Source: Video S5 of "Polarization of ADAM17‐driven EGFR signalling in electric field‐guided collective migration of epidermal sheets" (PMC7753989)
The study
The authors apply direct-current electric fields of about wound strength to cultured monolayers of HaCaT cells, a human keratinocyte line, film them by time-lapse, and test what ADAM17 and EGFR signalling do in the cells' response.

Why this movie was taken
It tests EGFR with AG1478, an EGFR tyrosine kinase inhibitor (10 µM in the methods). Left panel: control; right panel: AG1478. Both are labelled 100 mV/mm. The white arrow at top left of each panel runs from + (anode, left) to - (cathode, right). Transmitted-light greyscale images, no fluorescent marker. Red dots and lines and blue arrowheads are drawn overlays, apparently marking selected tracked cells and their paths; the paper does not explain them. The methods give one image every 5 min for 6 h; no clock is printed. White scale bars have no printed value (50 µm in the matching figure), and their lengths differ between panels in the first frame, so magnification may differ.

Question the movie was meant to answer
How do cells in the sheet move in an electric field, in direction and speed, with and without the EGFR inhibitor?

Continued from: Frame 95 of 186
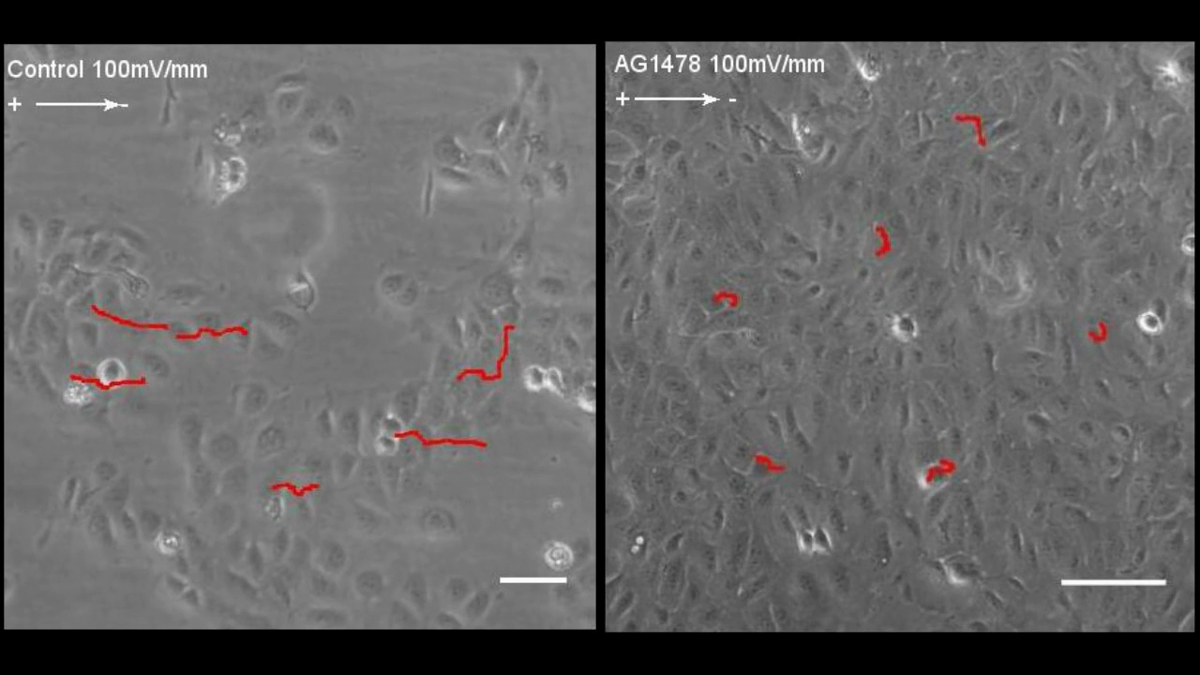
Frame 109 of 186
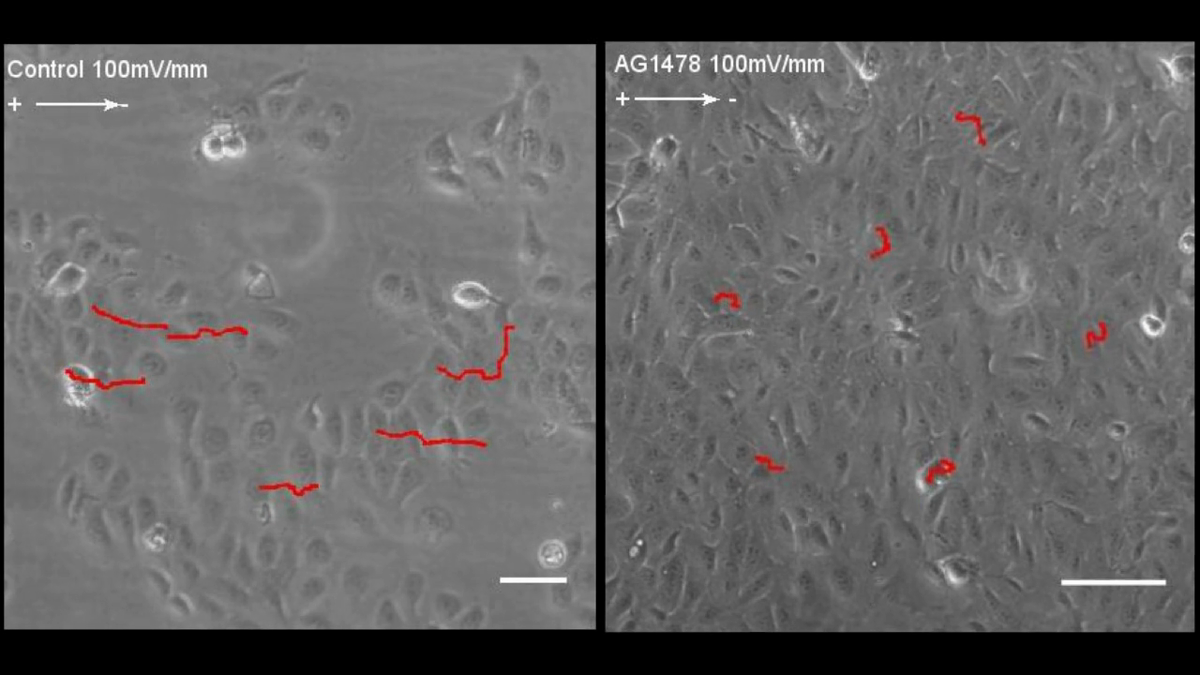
Control keratinocytes resume anodal travel as daughters re-spread. The two daughters of the marked chain cell flatten within about 15 min, and its path then lengthens toward the anode again, apparently continued in one daughter, so the heading is regained soon after division. The former crosser and the lower marked cell also gain anodal ground. In the trio, the cell that had rounded behind the marked lower cell splits into two unequal-looking bodies and flattens; the marked lower cell then brightens and draws in against the granular body, so crawling there nearly stops. The unmarked cell in the gap takes on a triangular shape and still travels farthest, though it slows.

Re-adhesion is not always stable. The upper-chain daughters stretch into a ragged mass with long processes together with their partner, then pull back into a bright, two-lobed body. Late in the interval, a broad flat cell above the former crosser contracts within one image or two into a bright oval tethered by a thin tail, either entering mitosis or losing adhesion.

In the AG1478-treated sheet, the lower daughters re-spread and the star-shaped cell divides into two, its retraction fibres still radiating around them; another cell rounds near the upper anode side. Marked cells still only jitter in place, so division and spreading work under the inhibitor without producing travel.

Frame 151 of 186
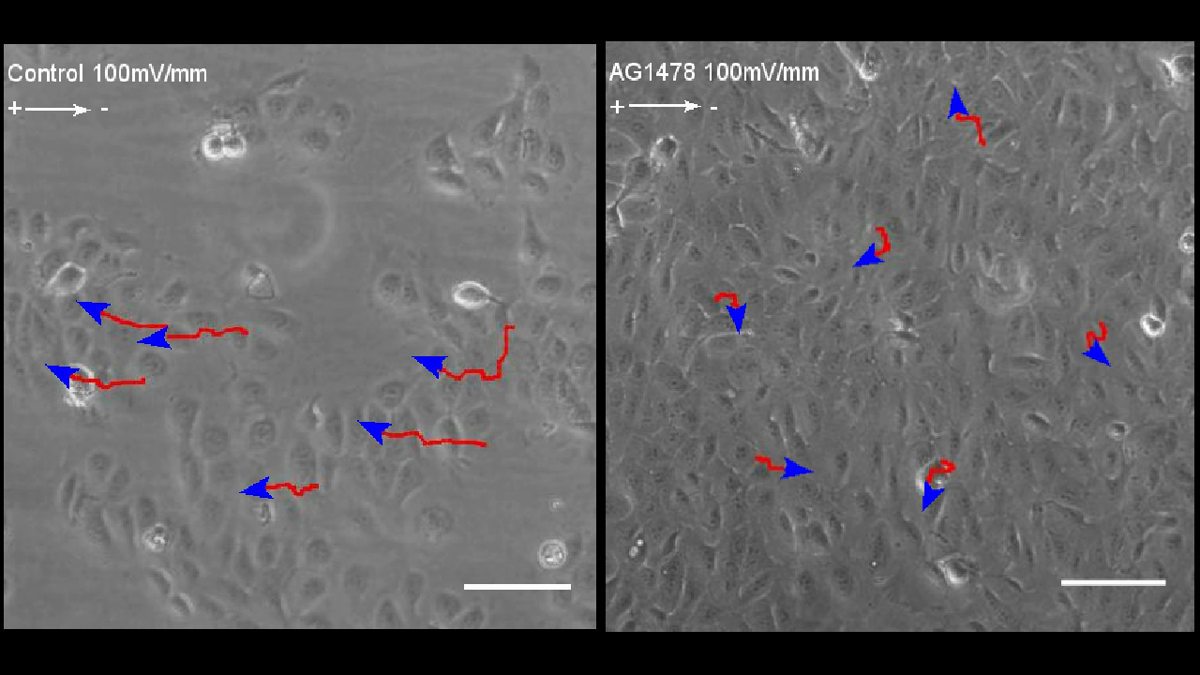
The keratinocytes show no new behaviour: every outline in both populations stays fixed, including the tethered oval and the triangular cell, so this is a held final image at about 6 h rather than arrested migration. The fate of those two cells stays unknown.

The added arrowheads summarize the earlier movement. All six marked control cells head toward the anode, whereas the six AG1478-treated cells point in scattered directions after short, winding paths. The control scale bar lengthens to match the treated one while the cells stay the same size. Rounded mitotic cells are also about equally large in the two panels, so the final bars are the believable ones and the early mismatch was a labelling fault. On that footing control cells ended nearly three mitotic-cell diameters from where they began, and treated cells about one.

EGFR kinase activity therefore probably supports both speed and a shared heading. In other HaCaT work, ADAM17/HB-EGF/EGFR signalling is needed for F-actin to polarize toward the anode in leader cells (PMC10365154), and AG1478 reduced directedness in the same field strength (PMC11763975). The loss may not be total, because the treated sheet crept slightly anodally as a whole, unless that was residual drift. Denser packing could also restrain the treated cells. The field as the cue is better supported: in the study's no-field movie the cells show no common heading.

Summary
HaCaT keratinocytes crawl by protruding, gripping the substrate and pulling forward while junctions couple them to neighbours. In other HaCaT work, a field polarizes F-actin toward the anode through ADAM17/HB-EGF/EGFR signalling (PMC10365154); none of this is visible here. Frames 1-109 hold 73 distinct images (every third frame is a repeat), which fits one image per 5 min for 6 h; times below assume that.

In the first 40 min (to frame 13) control cells moved little and without agreement. From about 40-70 min (frames 13-22) the islands shifted anodally as a population and kept doing so to the end, slowest around 185-240 min (56-73). One marked cell first went across the field and turned anodally by 140 min (43). Many cells rounded, divided and re-spread, particularly at 43-56 and 83-109. The marked chain cell itself rounded, divided and had its path resume anodally after its daughters flattened (83-109).

AG1478-treated cells stayed in a dense sheet. They rounded, divided and re-spread, but marked cells only made short, winding excursions; one sudden lengthening (40-43) is a tracking jump. The sheet as a whole crept anodally at roughly a quarter of the control rate, which may be residual sensing or slight drift. No further behaviour appears after 109; the rest is a held, annotated image.

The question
Largely answered for the control, partly for EGFR. All six marked control cells moved anodally, three from one island and the rest from other groups, and texture across the whole field agrees, while a fixed speck did not shift toward the anode. The same study's no-field movie shows no common heading, so the field is probably the cue. The six AG1478-treated cells ended with scattered headings and net displacements about a third of the control's. Mitotic cells are about the same size in both panels, which supports the final, matching scale bars; the earlier bars would widen the gap. EGFR kinase activity probably supports both speed and shared direction, and independent HaCaT work with AG1478 reports reduced directedness (PMC11763975). However, very short paths make direction hard to judge, the treated sheet was denser from frame 1, and few cells were marked.

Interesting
Control cells headed toward the anode, whereas many keratinocytes go to the cathode. This is not unique to this movie: two other HaCaT studies report anodal migration at 100 mV/mm (PMC11763975, PMC10365154), though one reports cathodal at 200 mV/mm (PMC7163358). Confidence in the heading relative to the printed polarity is high; the reason for the difference is open. Reverse the field and compare primary keratinocytes with HaCaT in one chamber.

A marked leader rounded, divided and had its path resume toward the anode within about 15 min of its daughters flattening (83-109). Direction may be re-read from the field rather than stored in the old adhesions. With one cell, confidence is low. Track both daughters of many divisions, with the field reversed during mitosis.

Cells kept rounding and dividing with AG1478 present (34-43, 56, 88-109), so mitotic contractility and re-spreading probably need less EGFR signalling than travel does. Confidence is moderate: these cells may already have been committed to divide, and inhibition was not measured here. Use phospho-EGFR staining, a cell-cycle reporter and longer treatment, at matched density. One refractile control cell crossed a gap quickly (83-109) after hours at rest, but this study's isolated cells travelled less than its monolayers, so contacts are not simply a brake.

